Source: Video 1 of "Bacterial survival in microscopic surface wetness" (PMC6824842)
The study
The authors let liquid medium containing bacteria evaporate on glass under controlled temperature and humidity, as a simple model of leaf surfaces that are wet at night and dry by day. They study the hydration conditions around the cells and cell survival.

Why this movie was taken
To observe the last phase of surface drying. Pseudomonas fluorescens (strain A506 in this study) was inoculated in half-strength M9 minimal medium with glucose on a glass-bottom well; during the wet phase cells grew and settled. Standard drying conditions are 28°C and 85% relative humidity, about 14 h until the surface looks dry to the naked eye; conditions during filming itself are not stated. Single greyscale panel, apparently bright field, no fluorescent marker shown, 20x objective. Red labels and arrows mark two surface-attached aggregates, a solitary cell and a floating pellicle (cell cluster at the liquid-air interface). Plays at real-time speed; no clock is printed. Scale bar 20 µm.

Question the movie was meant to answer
What happens to the remaining liquid during the final stage of drying, on bare glass and at the different kinds of cell groupings?

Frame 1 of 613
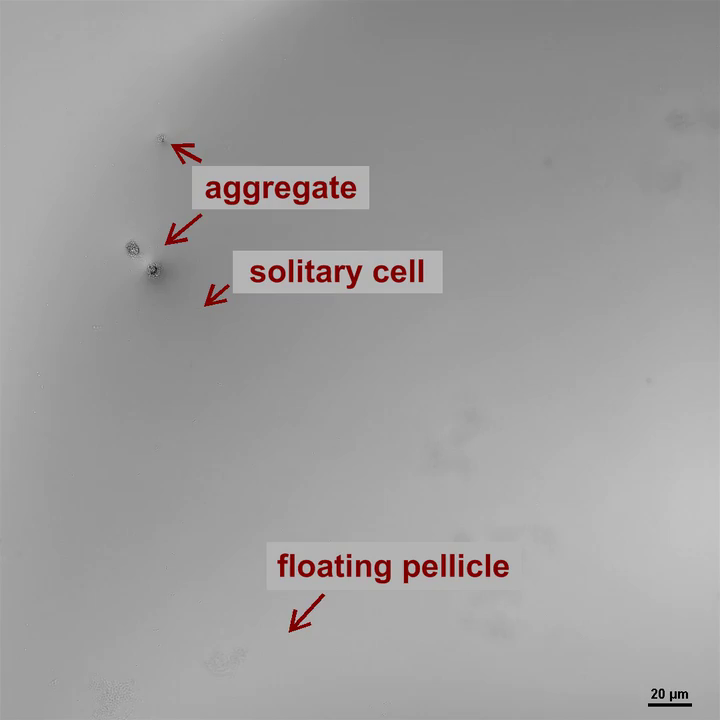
Pseudomonas fluorescens A506 has divided its population among several habitats in this evaporating medium: cells attached to the glass singly or in aggregates, and cells held together as pellicle at the liquid-air interface. On leaves, bacteria face the same daily drying. Aggregates are usually bound by secreted polymers, and as water leaves, the salts and other solutes around every cell become concentrated. The experiment asks where the last liquid goes: whether bare glass empties completely, and whether cells, by their size and grouping, hold water back by capillarity, perhaps helped by hygroscopic solutes and matrix.

At this moment the cells still appear to sit under or in a continuous liquid layer, since no drying front crosses the field. The layer is probably wedge-shaped. The surface-attached aggregates are sharp, and the pellicle patches near them at the lower left are nearly so, whereas the clusters farther right are blurred, as expected if they float higher on thicker liquid. Broad curved shading fits a sloping liquid surface. The lower labelled aggregate already has a dark and bright flank, which suggests that it is bending the liquid surface into a meniscus. The solitary cell shows no comparable distortion. Cell viability cannot be judged here.

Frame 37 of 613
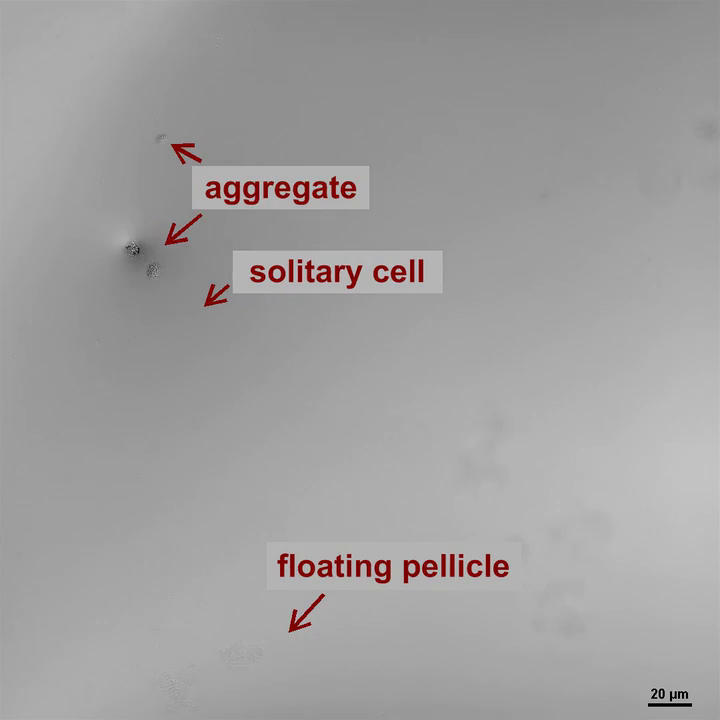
The liquid surface is letting go of the aggregates one after another. At first it distorts over two of them together: the member of the close pair nearer the presumed thick side, and the small upper aggregate, where the dark and bright flanks strengthen until about frame 29 and are gone by 33. The pair member releases by frame 35, leaving its cells plainly resolved, and the distortion then strengthens on its neighbour nearer the thin side. Each release is abrupt, as expected when a meniscus pinned on a rough, wettable cluster lets go and another cluster takes the load. The released aggregates have probably been re-covered by liquid, though a local rupture cannot be excluded.

Meanwhile, the pellicle clusters drift by roughly 10–30 µm toward the presumed thicker liquid, the lower patch farthest, while the aggregates stay put. This supports floating versus attached cells and suggests surface flow, driven by evaporation or surface-tension differences. Bare glass and the solitary cell still show no clear drying front.

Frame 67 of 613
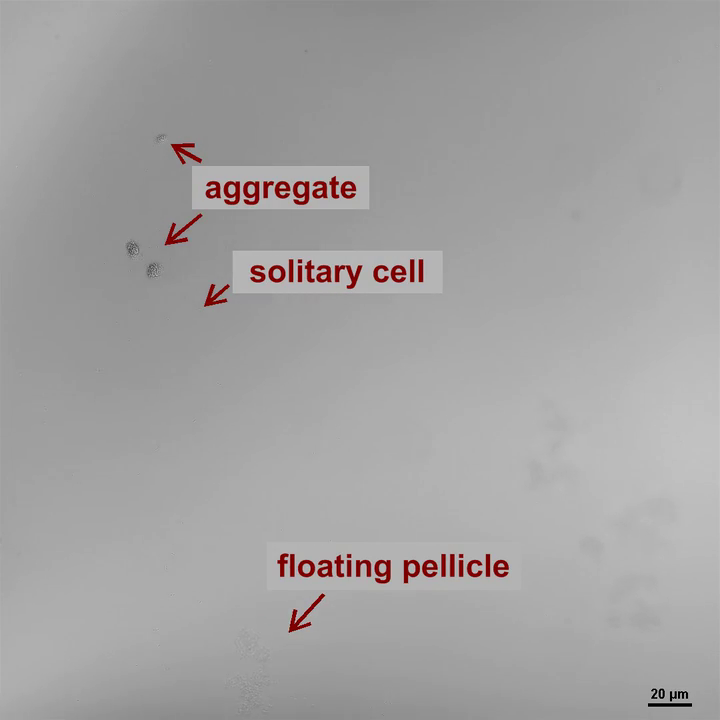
The remaining meniscus has tightened on its aggregate and then let go. The aggregate nearer the thin side darkens progressively and its flanking shading steepens, so the liquid surface is probably bending more sharply while caught on the rough cell cluster. Between frames 57 and 59 this distortion vanishes, and the surrounding shading evens out with it. A slow build-up followed by a sudden loss suggests contact-line pinning and snap-off rather than a change in the cells.

Both neighbours now show resolved cells with similar, modest contrast and no dry rim, so liquid probably still covers them. Release of the thick-side aggregate first, then the thin-side one, would fit liquid briefly deepening here, although thickness is not measured. Aggregates therefore do not yet hold isolated droplets.

The lower pellicle patch and the distant rafts drift about 30 µm farther in the same direction, showing that surface flow continues past the fixed aggregates. The patch nearest the label instead turns and moves only about 5–7 µm, so it may already be catching on the glass. Bare glass and the solitary cell still show no drying front.

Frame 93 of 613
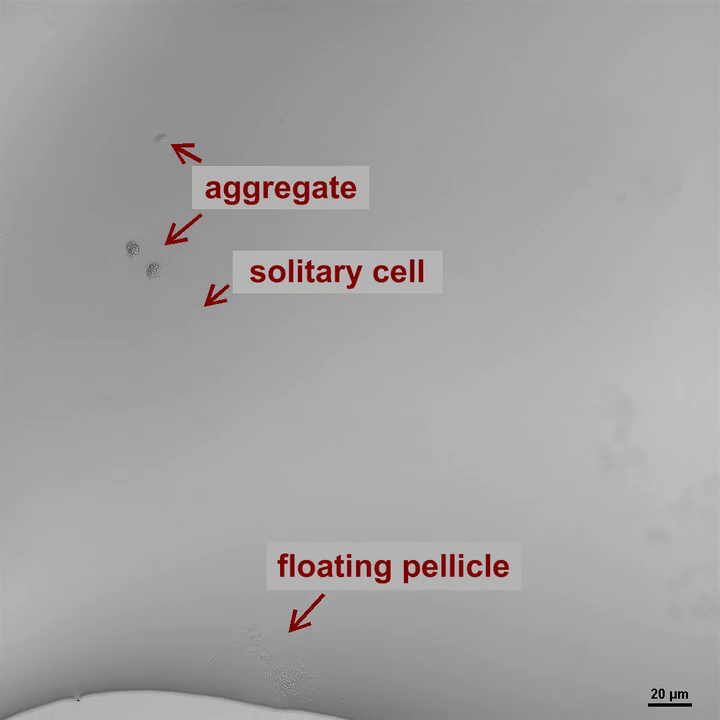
The bulk liquid is now pulling back from the glass. A receding contact line first becomes visible around frame 80 at the edge of the field beyond the pellicle, and by now has advanced about 13 µm as a smooth arc. The smooth, brighter area behind it has probably lost its bulk liquid, although a thin film or tiny droplets cannot be excluded. The dark band ahead of the arc fits a steep liquid edge. A small dark body on the line may be a cell or particle that is starting to catch the meniscus.

Some floating cells appear to be stranding as the liquid thins ahead of the line. The pellicle patch nearest the label has almost stopped drifting, while the neighbouring patch closer to the front shifts about 15–18 µm. A tiny raft of a few cells drifts about 20 µm, then slows and sharpens until its rods are resolved by about frame 91, so it has probably come down to the glass. The distant, blurred rafts still move about 30 µm and so probably still float.

The aggregates and solitary cell remain in the still-wet region. The front enters near the pellicle patches that were already nearly in focus with the glass, which fits thin liquid on that side.

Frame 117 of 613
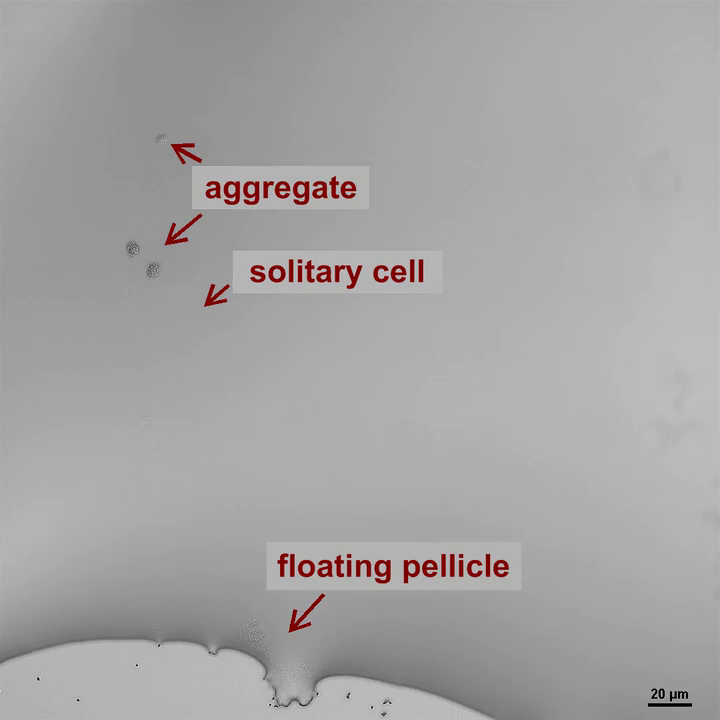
The retreating liquid is now splitting according to what sits on the glass. Over bare glass the contact line advances about 25 µm and leaves mostly smooth surface, but at the lower pellicle patch it has been caught since about frame 95. The line slides past on both sides, stretching a liquid tongue about 20 µm wide with a scalloped edge set with dark bodies. Packed, probably matrix-bound cells may offer many wettable pinning points and capillary gaps. This patch therefore now touches the glass or spans the thinning film, supporting the earlier suggestion of settling, while distant rafts still drift by nearly 30 µm.

Smaller objects hold the line only briefly. The dark body caught earlier stays in place behind the front, and several similar dots have joined it. These are probably single cells or tiny clusters wearing microdroplets, although dry particles could look similar. Two new notches show the next objects being caught, the larger one exactly where the tiny raft came to rest about 20 frames earlier. That raft moves no farther as the line reaches it, so it was stranded before the front arrived. The aggregates and solitary cell remain wet.

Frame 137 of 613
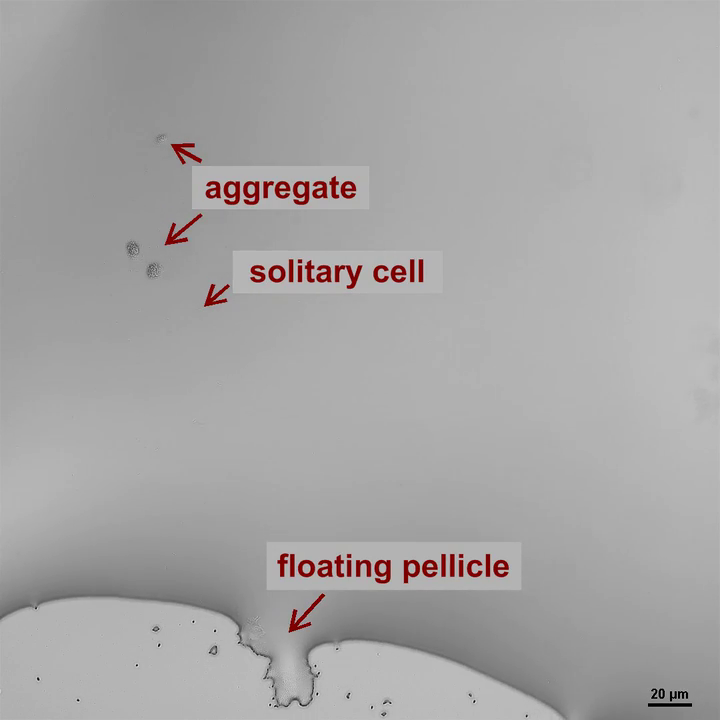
The receding liquid now leaves separate microdroplets behind, and their size appears to follow what holds them. Over bare glass the contact line retreats another 17–21 µm. Where it holds at the stranded small raft, the notch seen earlier stretches into a neck that breaks by about frame 124, leaving a dark-rimmed body 4–5 µm across. A second notch repeats the sequence between about frames 125 and 131 and leaves a smaller one. The rim and pale centre suggest a curved liquid cap, which strengthens the microdroplet reading; in the larger body, a known group of cells lies inside. Neighbouring single dots, caught only briefly, keep much less, though very small dry particles remain possible.

Pellicle still holds far more. The liquid tongue over the lower patch lengthens because its tip stays fixed while the line retreats alongside. From about frame 127 the line also catches in small steps along the upper patch, which barely moves, so it too has probably settled onto the glass. Many closely spaced cells would pin the line at many points. The aggregates and solitary cell are still ahead of the front.

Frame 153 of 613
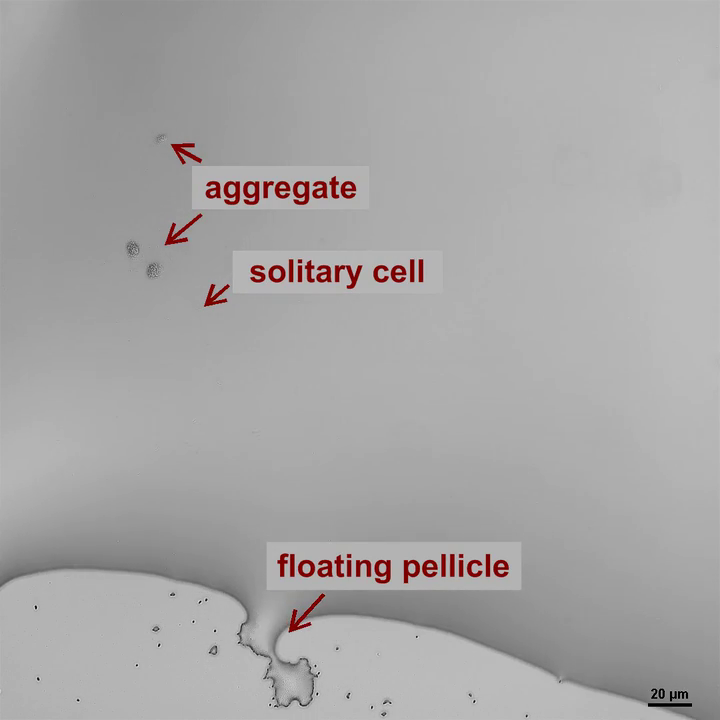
The lower pellicle patch is being cut off from the bulk liquid with its own puddle. The dry front on its bare-glass side bulges inward behind the patch and narrows the tongue's neck from about 20 µm to 3–4 µm. The opposite margin hardly moves because it stays pinned along the upper patch. The narrowing speeds up after frame 145, as expected if capillary tension pulls the liquid apart on both sides of a thinning neck. The puddle keeps its scalloped outline, so the settled, probably matrix-bound cells still hold its edge.

Over bare glass the front retreats 11–15 µm. The earlier notch breaks by frame 140, and two new ones catch and release by frame 153. Each leaves dark bodies only 1–3 µm across, which supports small, sparse objects retaining little liquid.

Within the wet region, at least three small bodies, perhaps unattached cells, move about 22–26 µm alongside the front, while attached cells beside them stay still. They travel in parallel at nearly the same speed, and in the same direction as the rafts, so flow carries them rather than swimming. The aggregates and solitary cell remain ahead of the front.

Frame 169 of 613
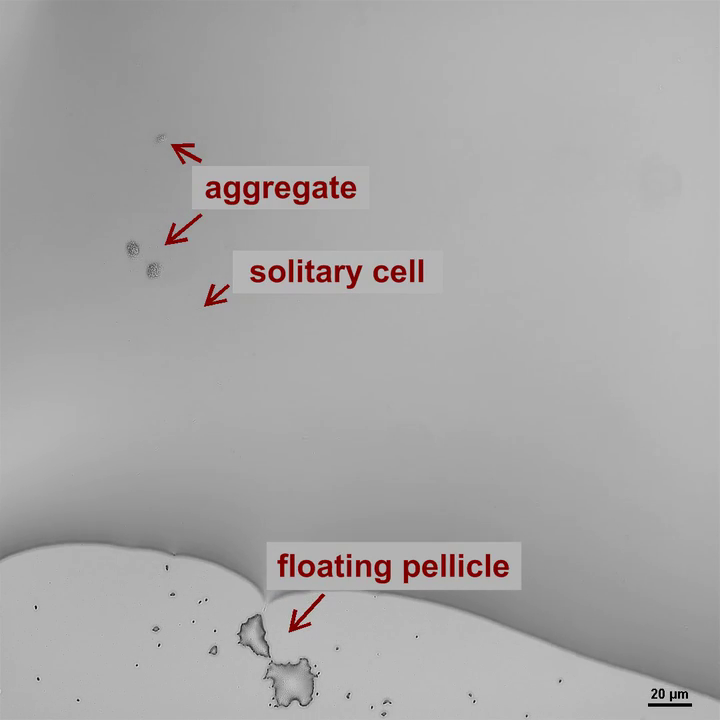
Both pellicle patches have now been left behind with their own liquid, matching the two-step separation the earlier necking predicted. By frame 156 the lower patch's puddle, about 20 µm across, joins the upper patch through a point contact at most. The dry front then slides along the upper patch until it meets its cells, where the smooth margin turns dark and ragged and stops. The remaining neck to the bulk liquid thins through frame 164, and by frame 169 it has snapped or is down to a thread. The cusp on the front, pointing back at the patch, fits a meniscus recoiling after release.

The upper puddle is about 12 by 20 µm, so retained liquid again follows the extent of the cell cluster. The lower puddle's outline barely changes. Pinned edges and concentrated solutes probably slow its loss, though its thickness is not measured.

Over bare glass the front retreats about 11 µm, leaving only another tiny body. The aggregates and solitary cell still await it.

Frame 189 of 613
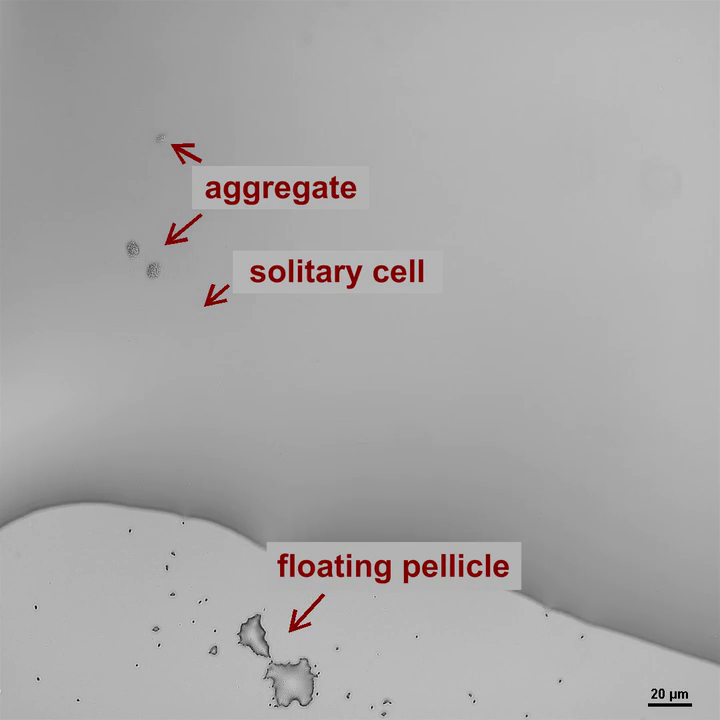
The front has broken free of the pellicle, and both patches now stand alone with their own liquid. The last neck to the upper patch is gone by frame 172 and the sharp cusp relaxes into a smooth line, confirming the snap-off and recoil suspected before. Neither puddle visibly shrinks or changes its ragged outline. Since they no longer connect through any visible liquid to the bulk, pinning by the settled cells, probably with concentrated solutes and matrix, is enough to keep them wet for now, though thinning would be hard to see.

Over bare glass the line retreats about 16–19 µm, slightly faster than before. It catches on at least five small objects in turn, each held for only a few frames before a fine neck breaks. Each keeps a dark body 1–3 µm across, near single-cell size, so a lone cell probably can hold a little liquid. The labelled solitary cell and aggregates remain roughly 100 µm or more ahead of the front, so that remains to be tested on an identified cell.

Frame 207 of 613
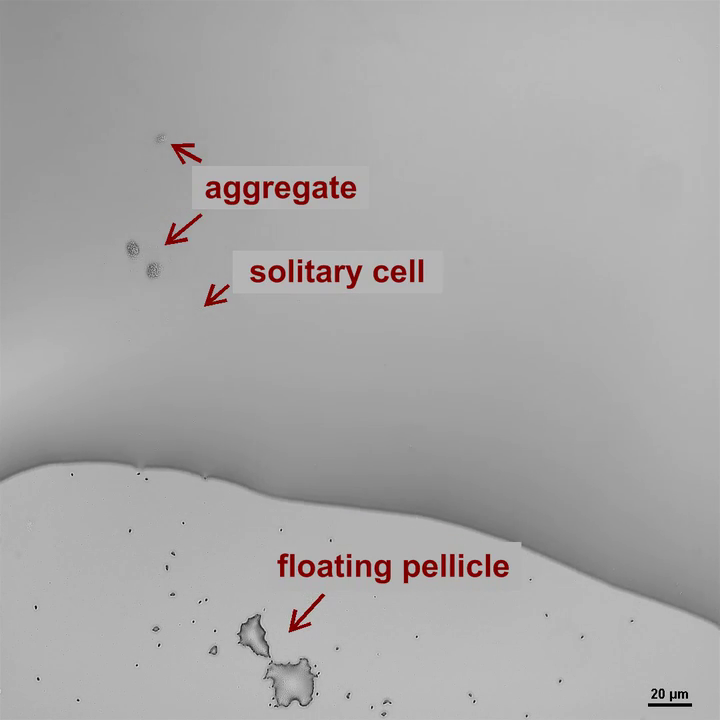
With the pellicle released, the bulk liquid retreats over sparsely populated glass, and only very small objects interrupt it. The contact line advances about 17–20 µm, at a similar or slightly higher rate, and the bend left where it had been held by the pellicle flattens. Surface tension is probably smoothing the liquid edge now that no large cell cluster anchors it.

Individual objects catch the line in succession late in the interval. Each catch makes a small notch that breaks within a few frames and leaves a dark body about 1–2 µm across. Two bodies only 3–4 µm apart stay visibly separate, so sparse anchors retain their own traces of liquid, if these are wetted cells, without building a shared puddle like the pellicle's. Earlier microdroplets and both puddles show no clear shrinkage.

The solitary cell is now about 75 µm ahead of the front and the close aggregate pair about 90 µm; all the labelled attached cells still appear covered.

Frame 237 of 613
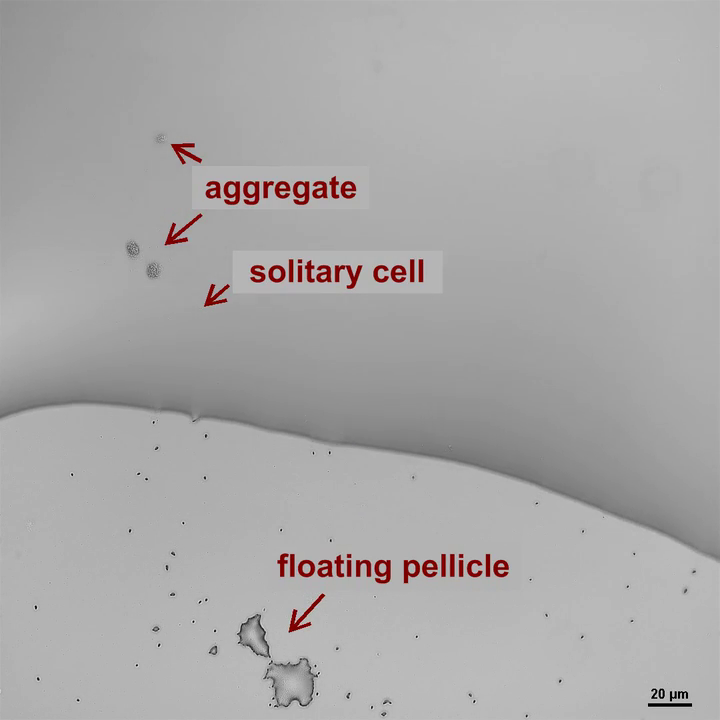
The bulk liquid keeps emptying the sparsely populated glass, retreating about 27 µm over this interval, slightly slower than just before, at about 0.9 against 1.1 µm per frame. Ten or more objects catch the line in turn, including two neighbouring notches late in the interval, but none stops the front as a whole. Each neck breaks within about five frames, leaving a dark body 1–3 µm across. These isolated cells or particles probably pin the line at one point only, too little to resist capillary pull.

Earlier microdroplets and both pellicle puddles keep their outlines. If they are still wet, dissolved salts may have become concentrated enough to lower their vapour pressure and slow further loss. Dried residue would also stay unchanged, at least for the smallest bodies.

Just ahead of the front, a small group slides about 18 µm along it and then nearly stops by frame 233, and a few neighbouring specks drift about 8–10 µm. They are probably unattached cells carried by flow and now stranding as the liquid thins over them, as the tiny raft near the pellicle did, while blurred rafts deeper in the liquid still drift. The solitary cell, about 50 µm ahead, and the close aggregate pair, at 60–65 µm, still appear covered.

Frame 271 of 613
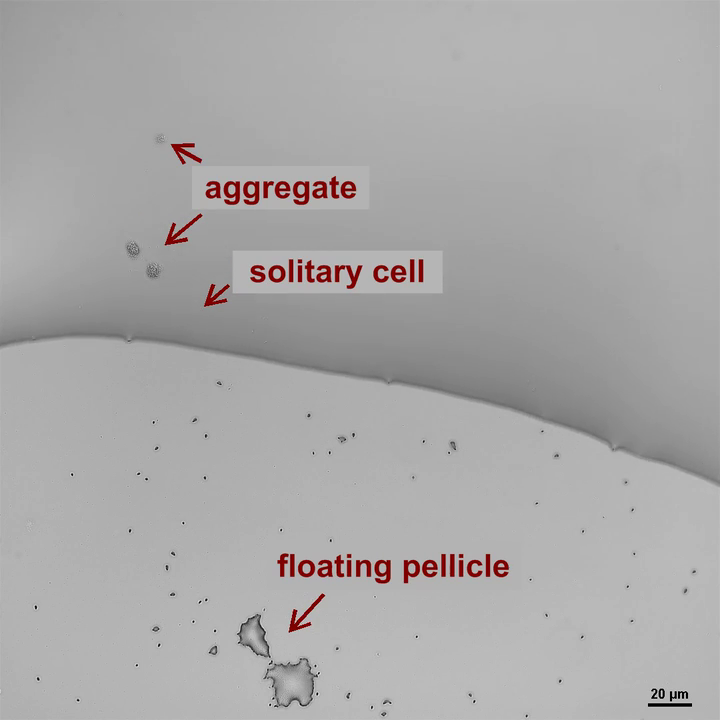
The retreating liquid again leaves more behind where the anchor is larger. The contact line recedes about 30 µm, still near 0.9 µm per frame, and most small objects hold it only briefly and keep bodies 1–2 µm across. Two anchors hold it longer: one is caught by frame 239 and freed by about 251, the other, caught by 245, still trails a neck at 253 and is freed by 255. The second lies where the small sliding group came to rest, and the first, close to where the neighbouring specks drifted, shows three or four separate dark points as it dewets. Each keeps an irregular body about 4–5 µm long, so these are probably groups of a few cells, whose several contact points and gaps resist capillary pull longer than one cell can. Cells that floated until the last moment can therefore become anchors too.

Between anchors the line smooths within a few frames, and both pellicle puddles and older bodies keep their outlines.

Three new notches mark the next catches. The solitary cell is now only about 20 µm ahead of the front and the nearer close aggregate about 30 µm; both still appear covered, so the comparison of identified cells is imminent.

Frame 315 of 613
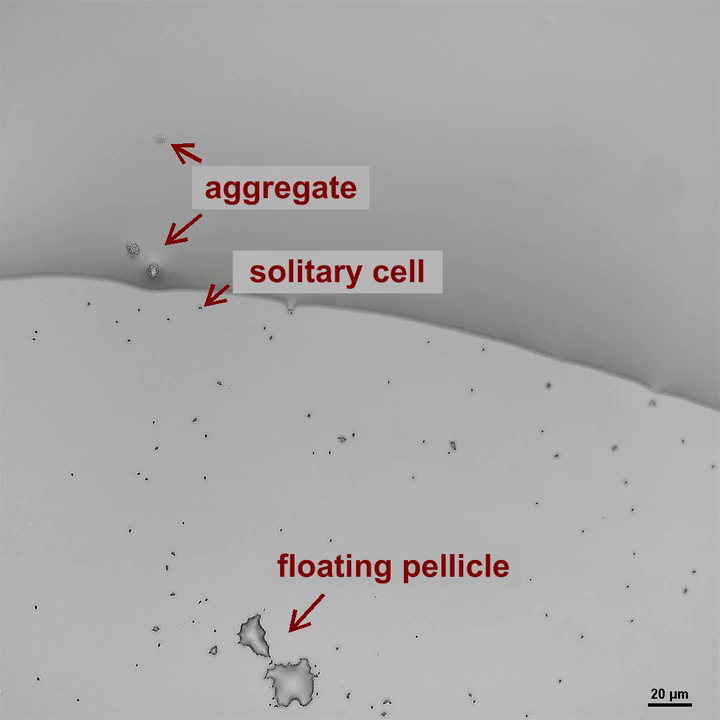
The labelled solitary cell has now been uncovered and keeps only a trace of liquid, while the nearest aggregate is already bending the liquid before the contact line touches it. The front reaches the solitary cell by frame 300 and has released it by 308, leaving a dark body about 2 µm across where the cell was barely visible before. This identified cell matches the many small bodies behind the front, so at least some of those are probably single cells in microdroplets rather than dry particles.

At the nearer member of the aggregate pair, a dark flank toward the front and a bright one behind appear by frame 308 and strengthen by 315. The thinning liquid has probably dropped to the aggregate's height, so its surface now climbs the packed cells; the return of this distortion supports the earlier meniscus reading. The front bulges toward the dry side there, having retreated about 24 µm against roughly 30 µm over bare glass. The other labelled aggregates still appear covered.

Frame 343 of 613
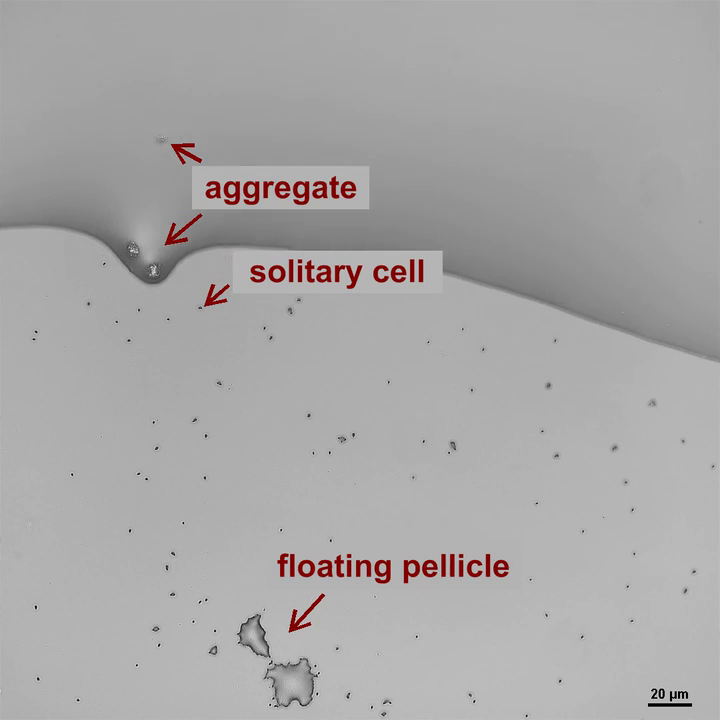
The close aggregate pair now anchors the retreating liquid far more strongly than any single cell has. Over bare glass on both sides the contact line recedes about 22 µm, but at the nearer aggregate it moves only 2–3 µm, so the liquid is drawn into a rounded tongue about 20 µm deep. The bulge grows steadily from frame 320 without a slip. The edge stands a few micrometres outside the cells, so the aggregate probably holds a skirt of liquid drawn up against its height and into the gaps between its packed cells.

The neighbouring aggregate has begun to share the load. Its contrast rises as the edge closes in on its flank, and the bright slope behind the pair widens, suggesting one meniscus spanning both clusters.

Single small objects along the same front still let go within a few frames, leaving bodies 1–2 µm across. The solitary cell's body and both pellicle puddles look unchanged, and the far aggregate remains covered.

